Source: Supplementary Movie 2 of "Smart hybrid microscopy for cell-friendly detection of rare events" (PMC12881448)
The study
The authors build a microscope that watches living cells in phase-contrast, which needs no label. A neural network scores the images during acquisition, and the microscope adds fluorescence imaging only when the score passes a threshold.

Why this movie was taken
It is one of three example acquisitions with a network trained to find apparent contacts between mitochondria (tubular in phase-contrast) and spherical organelles, which could be lipid droplets or lysosomes. The cells are COS-7 (monkey kidney) expressing mEmerald-PLIN5, a lipid droplet marker, kept at 37 °C. Left: phase-contrast (gray), with the above-threshold network event score overlaid in orange. Right: widefield mEmerald-PLIN5 fluorescence (magenta); this panel is black and labelled "inactive" when fluorescence is off. One frame per second; the printed clock runs from 0 to 26 s. Scale bar 10 µm.

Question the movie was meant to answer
Where and when does the network report an event in the phase-contrast images, and does the spherical organelle at that site carry the lipid droplet marker?

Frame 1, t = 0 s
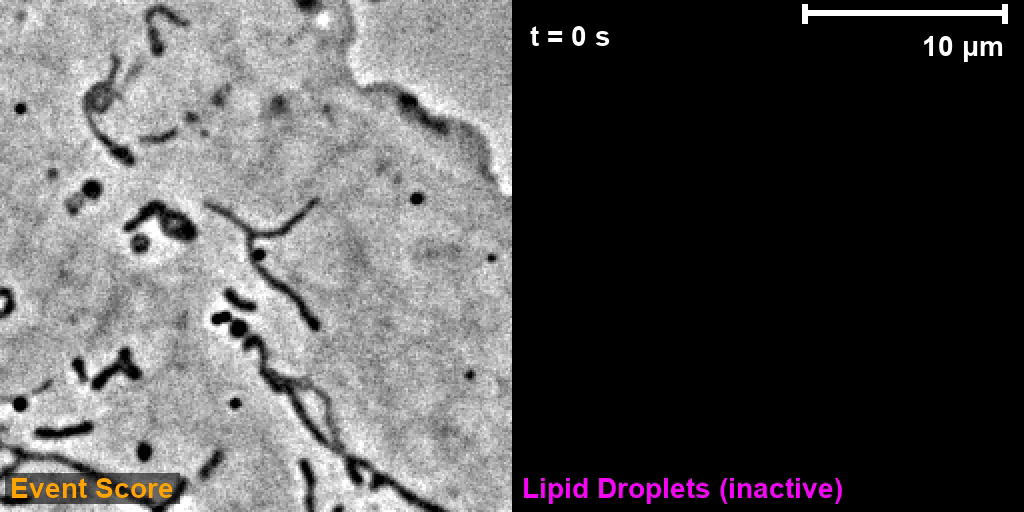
The thin periphery of a COS-7 cell, ending at a ruffled edge, spreads its organelles almost in one plane, so mitochondria and small spherical organelles stand out by refractive index alone. The mitochondria are a mixed population: short rods, a three-armed branched tubule, long strands running away from the edge, and a few with rounded or ring-like swellings. Among them lie dark spheres of roughly half a micrometre to a micrometre, which could be lipid droplets or lysosomes.

In other work, motors carry these organelles along microtubules, and mitochondria meet droplets at contacts where fatty acids can pass for oxidation or storage. PLIN5 coats droplets and anchors mitochondria to them through its C-terminus, also in COS-7 cells (PMC8953689), so its expression here may itself favour contact. Lysosomes also touch mitochondria, including at some fission sites (PMC8429648), so the identity of the sphere matters.

At the start, one sphere already lies against the branched mitochondrion just below its junction, and a larger one sits among short pieces at the top of the long strand: a rod-shaped mitochondrion and a two-lobed body that could be a mitochondrial fragment or two small spheres. Neither sphere carries an above-threshold score, so fluorescence stays off and none can yet be identified. Adjacency at this resolution does not prove membrane tethering; the coming seconds will show which pairs stay together.

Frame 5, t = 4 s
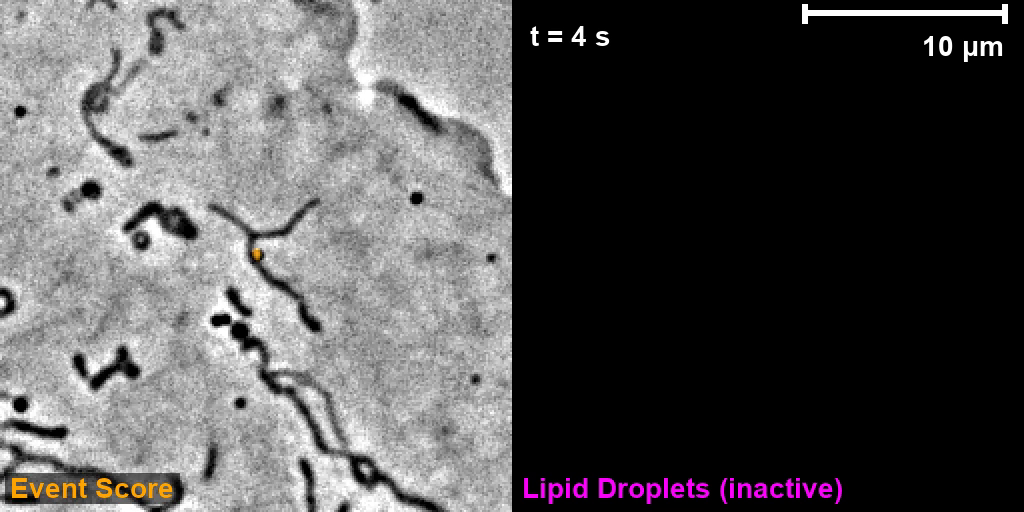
The sphere below the branch junction stays paired with its mitochondrion for all four seconds while other organelles move past. It shifts by perhaps 0.1 µm, settling slightly more over the tubule. At 4 s the network marks this site above threshold for the first time, but since the two were already touching at 0 s, the score's onset does not mark a new contact. Persistence fits a tether, though shared anchorage or chance overlap would look the same. Fluorescence is still off, so the sphere remains unidentified.

Elsewhere, a rod mitochondrion near the lower cell interior slides lengthwise by more than 1 µm, fastest in the first two seconds, and a nearby dark sphere leaves its place within one second. Such directed runs probably reflect motors on microtubules, so the stillness of the scored pair is not general immobility. The sphere among the short pieces also holds its place, unscored.

At the cell margin, the ruffle reshapes, probably through actin remodelling. The break that shows in the edge at 4 s coincides with a round body of bright phase signal, seen at the ruffle from 0 s and now lying across the margin, so it need not mean that the edge itself has retracted.

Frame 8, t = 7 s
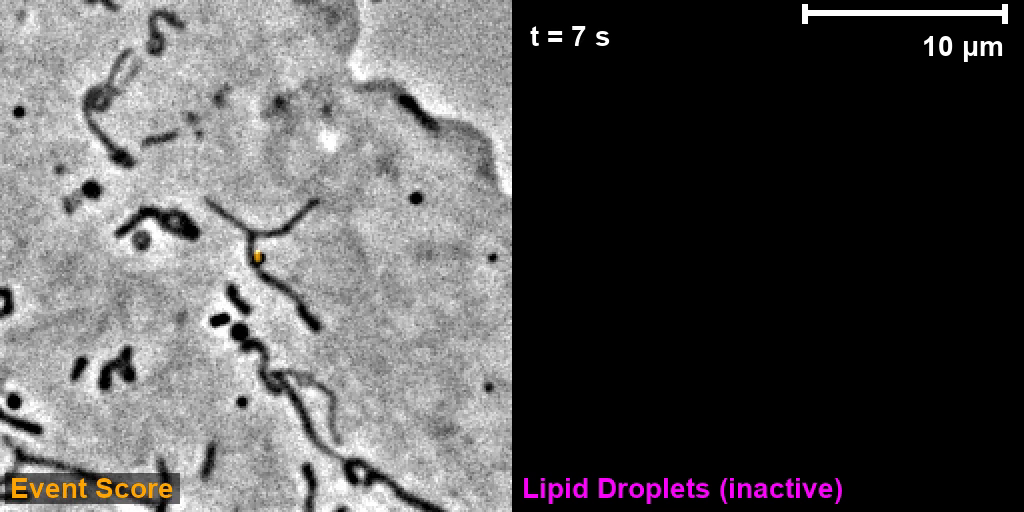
The scored sphere and the branched mitochondrion stay together for another three seconds, although the sphere shifts 0.1-0.2 µm away from the junction and now sits on the flank of the tubule. A flexible tether, or a sphere merely held alongside, would allow such small slippage. Brief scores also appear on the swollen tip of a curved mitochondrion at 5 s and beside the sphere among the short pieces at 6 s. Neither site changes shape, so these are marginal calls, not new contacts. PLIN5 imaging is still off.

The round body with a bright phase signal leaves the cell margin, moves about 1.5 µm inward by 5 s, pauses, then jumps roughly 2.7 µm by 7 s. The margin it crossed is whole again at 5 s, so the body had only masked the edge. Its abrupt, uneven steps suggest a particle drifting in the medium above the thin periphery; a macropinosome carried by motors is possible but less likely. In the lower interior, two mitochondrial pieces separate clearly by 6 s, though fission cannot be told from touching neighbours parting.

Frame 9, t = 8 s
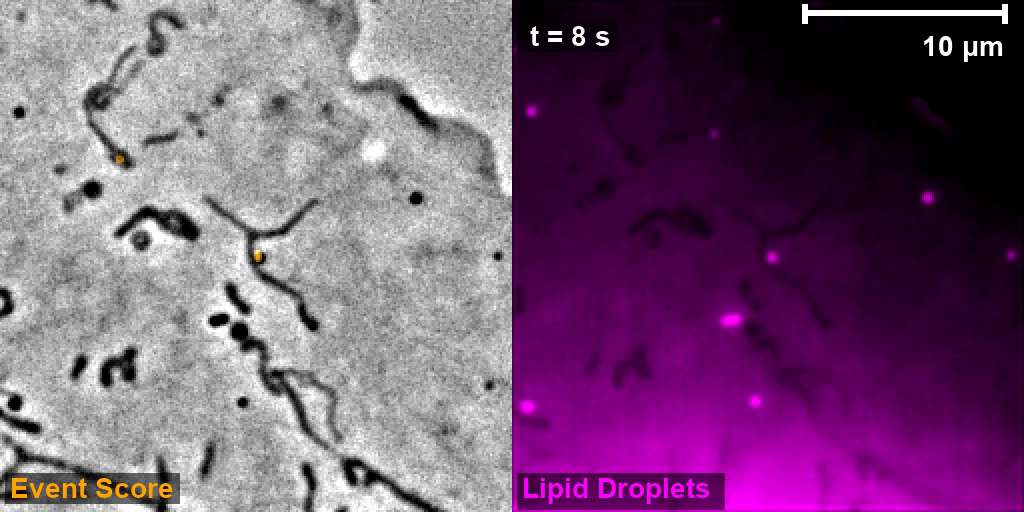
The scored sphere is PLIN5-positive, so the pair held against the branched mitochondrion is a droplet-mitochondrion pair, with fluorescence now switched on for the first time. The swollen mitochondrial tip, scored again, has no PLIN5 spot, so that call is probably a false positive or involves another organelle.

PLIN5 also sorts the other spheres. Several isolated ones are droplets, but the large sphere at the top of the long strand lacks the marker and may be a lysosome. The two-lobed body beside it is strongly PLIN5-positive, so it is probably two abutting droplets, separated from the large sphere by a narrow gap.

Mitochondria appear as shadows in diffuse PLIN5 signal, as expected if they exclude a soluble cytosolic pool; the signal rises inward, probably because the cell thickens. No PLIN5 enrichment shows along mitochondria, though widefield could hide a small contact patch.

The roaming bright body moves about 2 µm back toward the margin in one second, a reversal that fits an untethered particle above the cell better than transport along one track.

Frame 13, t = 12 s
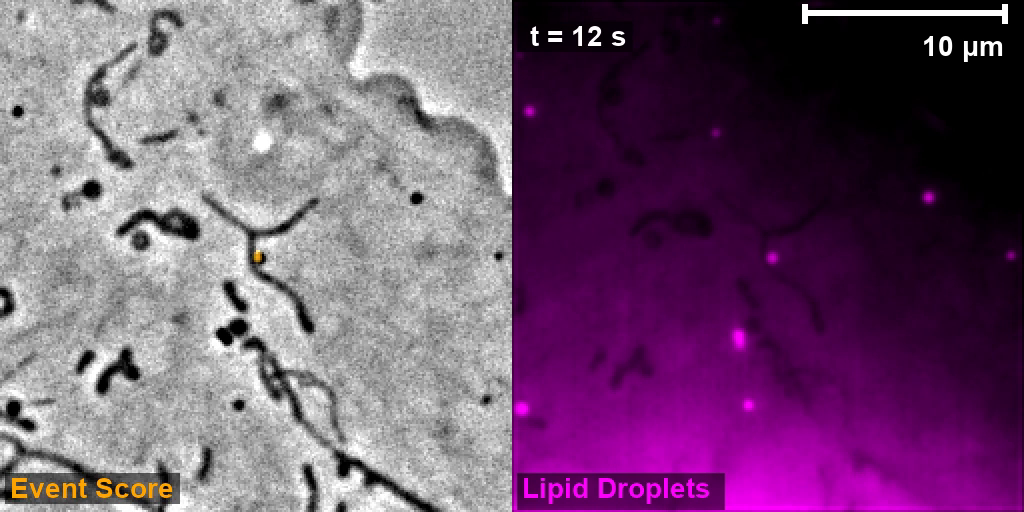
The scored droplet stays against the branched mitochondrion for another four seconds, PLIN5-positive and above threshold throughout, even as the mitochondrion's lower arm smooths out a kink. Lasting proximity while the partner bends fits a tether but does not prove one.

The neighbouring PLIN5-positive pair behaves differently. Between 10 and 12 s it turns through about 90°, half of it in each second, and in the last second also shifts by about 0.8 µm, which nearly closes the narrow gap to the large PLIN5-negative sphere, possibly a lysosome. Its two lobes turn together, which supports two adhering droplets; a motor pull or a shove from a neighbour could drive the turn. The network leaves this droplet-sphere approach unscored.

The swollen mitochondrial tip loses its score by 10 s, when a different PLIN5-negative sphere is scored once, so these calls remain marginal.

The roaming bright body shifts only about half a micrometre per second until 10 s, then jumps about 4 µm in one second and a further 2 µm in the next. Such uneven steps are of the size expected for a particle about a micrometre or less across diffusing freely in medium, so it probably lies above the cell.

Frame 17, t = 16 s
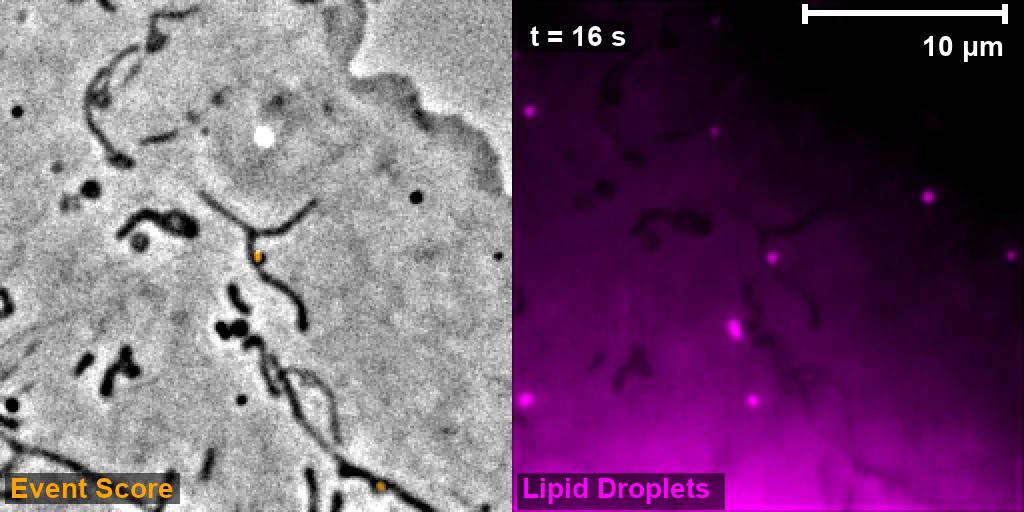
The scored droplet remains PLIN5-positive and alongside the branched mitochondrion through 16 s, even though the mitochondrion's lower arm curls and its tip swings by a few tenths of a micrometre. This again fits a flexible tether, and again cannot exclude shared anchorage.

At 15 s the network also begins scoring a site on the long strand. No separate sphere or PLIN5 spot is evident there, so it is probably a false call on a thickening, though a faint droplet could hide in the diffuse PLIN5 signal.

The other PLIN5-positive pair swings back by about 20° and 0.4 µm by 13 s, then turns slowly the other way again. The gap to the PLIN5-negative sphere is gone from 13 s and their outlines merge, so the contact has outlasted the abrupt turn that led to it, still unscored. Meanwhile a small PLIN5-negative sphere travels away from the ruffled margin at about 2 µm/s, probably a lysosome or endosome on a microtubule. The roaming bright body only wanders within about 1 µm, while a curled mitochondrion near it opens out into a thin tubule.

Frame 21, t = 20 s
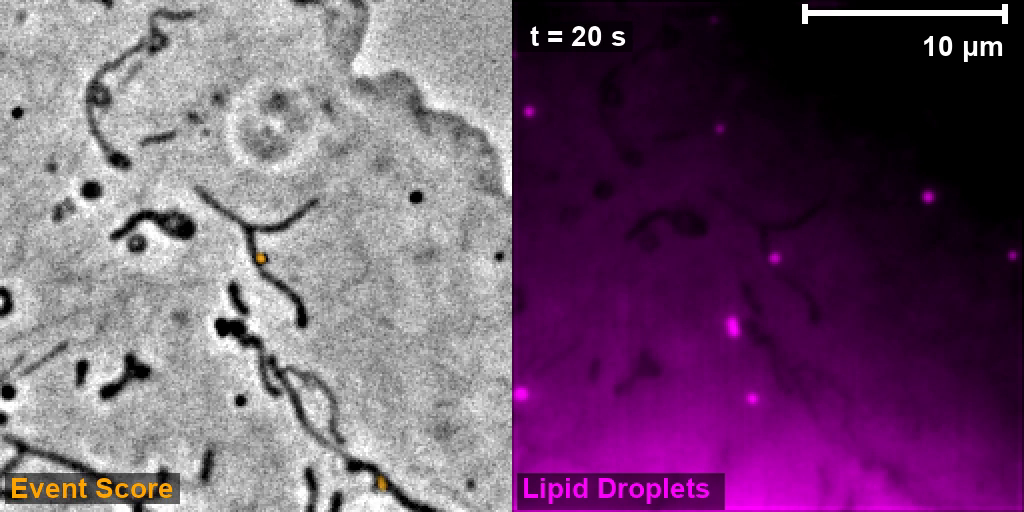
The scored droplet keeps its PLIN5 coat and stays beside the branched mitochondrion, sliding only 0.1-0.2 µm outward along its flank by 20 s. The pair has now been together for 20 s, which still fits a loose tether or shared anchorage.

Nearer the margin, the curved mitochondrion with the swollen tip reaches its neighbour: the thin tubule at its other end closes a small gap at 18 s, and by 19-20 s the two form one unbroken outline. This may be docking or fusion, though one tubule lying over another would look the same without a matrix marker.

The PLIN5-positive pair and its PLIN5-negative partner stay merged in outline, with their centres closest at 18 s, and the partner now abuts the end of the long mitochondrial strand; the network scores neither contact. Its calls on the long strand flicker, and the swollen mitochondrial tip scores once at 19 s. Neither site has a PLIN5 spot.

In the lower interior, a branched mitochondrion folds one arm by 19 s and re-extends it by 20 s, probably under motor or cytoskeletal forces.

The roaming body fades into a ring about 4 µm wide, as if leaving focus, which the thin periphery hardly allows; this supports a particle above the cell.

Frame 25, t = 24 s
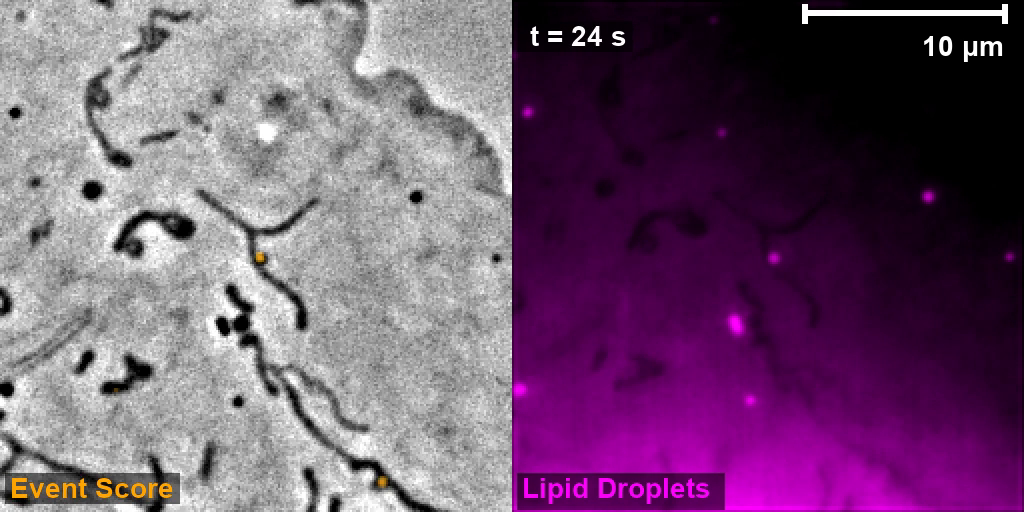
The scored droplet remains PLIN5-positive beside the branched mitochondrion through 24 s, while nearby partnerships change. The tubule that had joined two mitochondria near the margin breaks at 21 s, leaving a gap of about 1 µm in phase and in its PLIN5 shadow. The break lies about 1 µm from the junction, so a short length stays with the neighbour. That fits fusion followed by fission, a sequence known in other cells (PMC3359327), but overlapping tubules sliding apart could look alike.

Another curved, swollen mitochondrion closes its tip on a ring-like body by 22 s, and the two still touch at 24 s. The body lacks a PLIN5 spot, so it is probably a vesicle or a rounded mitochondrial fragment. The network leaves this apparent contact unscored, yet keeps calling the long strand, the swollen tip at 21 and 22 s, and lower-interior mitochondria for single frames, none with a PLIN5 spot.

A narrow gap reopens between the PLIN5-positive pair and the PLIN5-negative sphere by 23 s, so their close packing was reversible; the sphere stays close to the mitochondria.

Beside the long strand, a thin tubule swings its end free by 22 s and reaches over 1 µm outward, probably motor-driven.

The roaming body's ring gives way to a dark core, then a bright spot, supporting a particle moving through focus above the cell.

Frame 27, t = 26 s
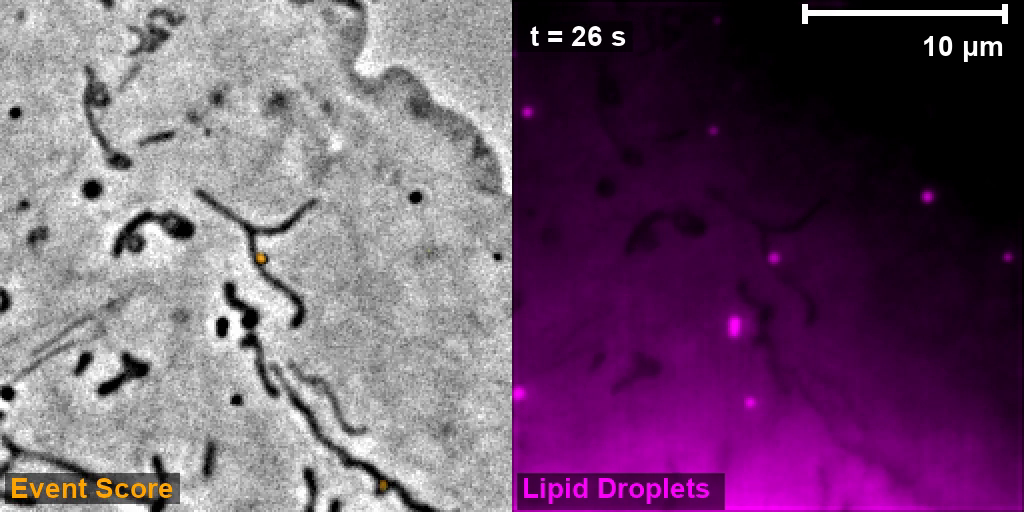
The scored droplet ends the movie as it began, beside the branched mitochondrion, PLIN5-positive and above threshold even as the mitochondrion's lower tip curls back. Its 26 s of shared position make it the one sustained call the marker supports; tethering remains probable, not shown.

The PLIN5-negative sphere moves roughly 0.5 µm away from the PLIN5-positive pair, widening their gap. The short mitochondrion has bent toward it, and their outlines run together at 25-26 s, while the long strand's end stays close on the other side. The sphere therefore probably associates more firmly with mitochondria than with the droplets; if it is a lysosome, this could be a mitochondrion-lysosome contact, though the network leaves it unscored.

The thin tubule's inner end stands clear of the long strand from 25 s, again either through fission or parting of overlapping tubules. The network still scores the long strand and, once at 25 s, a small dark body toward the margin, both without PLIN5 spots.

The roaming body jumps about 3.5 µm in one second, then fades, again suggesting a particle above the cell.

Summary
In the thin periphery of a COS-7 cell, mitochondria, PLIN5-coated droplets and unmarked vesicles share almost one plane, where they move, meet and part within seconds. One sphere lies against a branched mitochondrion from 0 s. The network first scores it at 4 s, and once fluorescence is on at 8 s it proves PLIN5-positive. The droplet slides only a few tenths of a micrometre by 26 s, while the mitochondrion's lower arm straightens and curls.

Nearby, two probably adhering droplets turn about 90° between 10 and 12 s and press against a larger PLIN5-negative sphere. Their outlines merge from 13 s and part by 23 s, after which the sphere runs together in outline with a short mitochondrion at 25-26 s. Nearer the margin, a thin mitochondrial tubule joins a neighbour's outline by 19-20 s and breaks at a new place at 21 s. Another thin tubule swings away from the long strand by 22 s, and its inner end is clear from 25 s. Motors and cytoskeletal forces probably drive much of this movement. The ruffled margin reshapes throughout, whereas the erratic roaming body is probably a particle above the cell.

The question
The movie answers this partly. The network's sustained call is the sphere beside the branched mitochondrion, scored first at 4 s and through 26 s; the PLIN5 frames, from 8 s to the end, show that it carries the droplet marker. Its score does not time a new contact, because the pair was already adjacent at 0 s.

Other calls lack matching PLIN5 spots: the swollen mitochondrial tip (8, 9, 19, 21 and 22 s), the long strand (from 15 s, flickering) and single-frame calls such as those at 10 and 25 s. The extra calls at 5-6 s came before fluorescence. New apparent contacts at 12-13, 22 and 25 s went unscored. Widefield images cannot prove tethering.

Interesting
1. *Stillness without a mitochondrion.* An isolated PLIN5-positive droplet near the margin moves only about 0.1 µm between 0 and 26 s, so the scored droplet's persistence is weak evidence for a mitochondrial tether. ER or cytoskeleton may hold both. The observation is firm, the anchor a guess. Test: ER and microtubule labels, nocodazole, and PLIN5 lacking its last three residues, which abolishes droplet-mitochondria coupling in COS-7 cells (PMC8953689).

2. *A reversible three-way meeting.* The PLIN5-negative sphere touches the droplet pair, then leaves it and ends against a short mitochondrion. It may be a lysosome sampling droplets, or a droplet lacking PLIN5. The apparent contact and separation are clear; identity and function are uncertain. Test: LAMP1, a neutral-lipid dye and split-fluorescent contact reporters.

3. *Two mitochondrial partings.* One tubule joins a neighbour and breaks within about two seconds, about 1 µm from the junction; another leaves the long strand. These could be fusion and fission, or overlapping tubules meeting and parting. The separations are fairly clear, their cause unresolved. Test: matrix photoactivation beforehand to test continuity, with Drp1 imaging and inhibition.

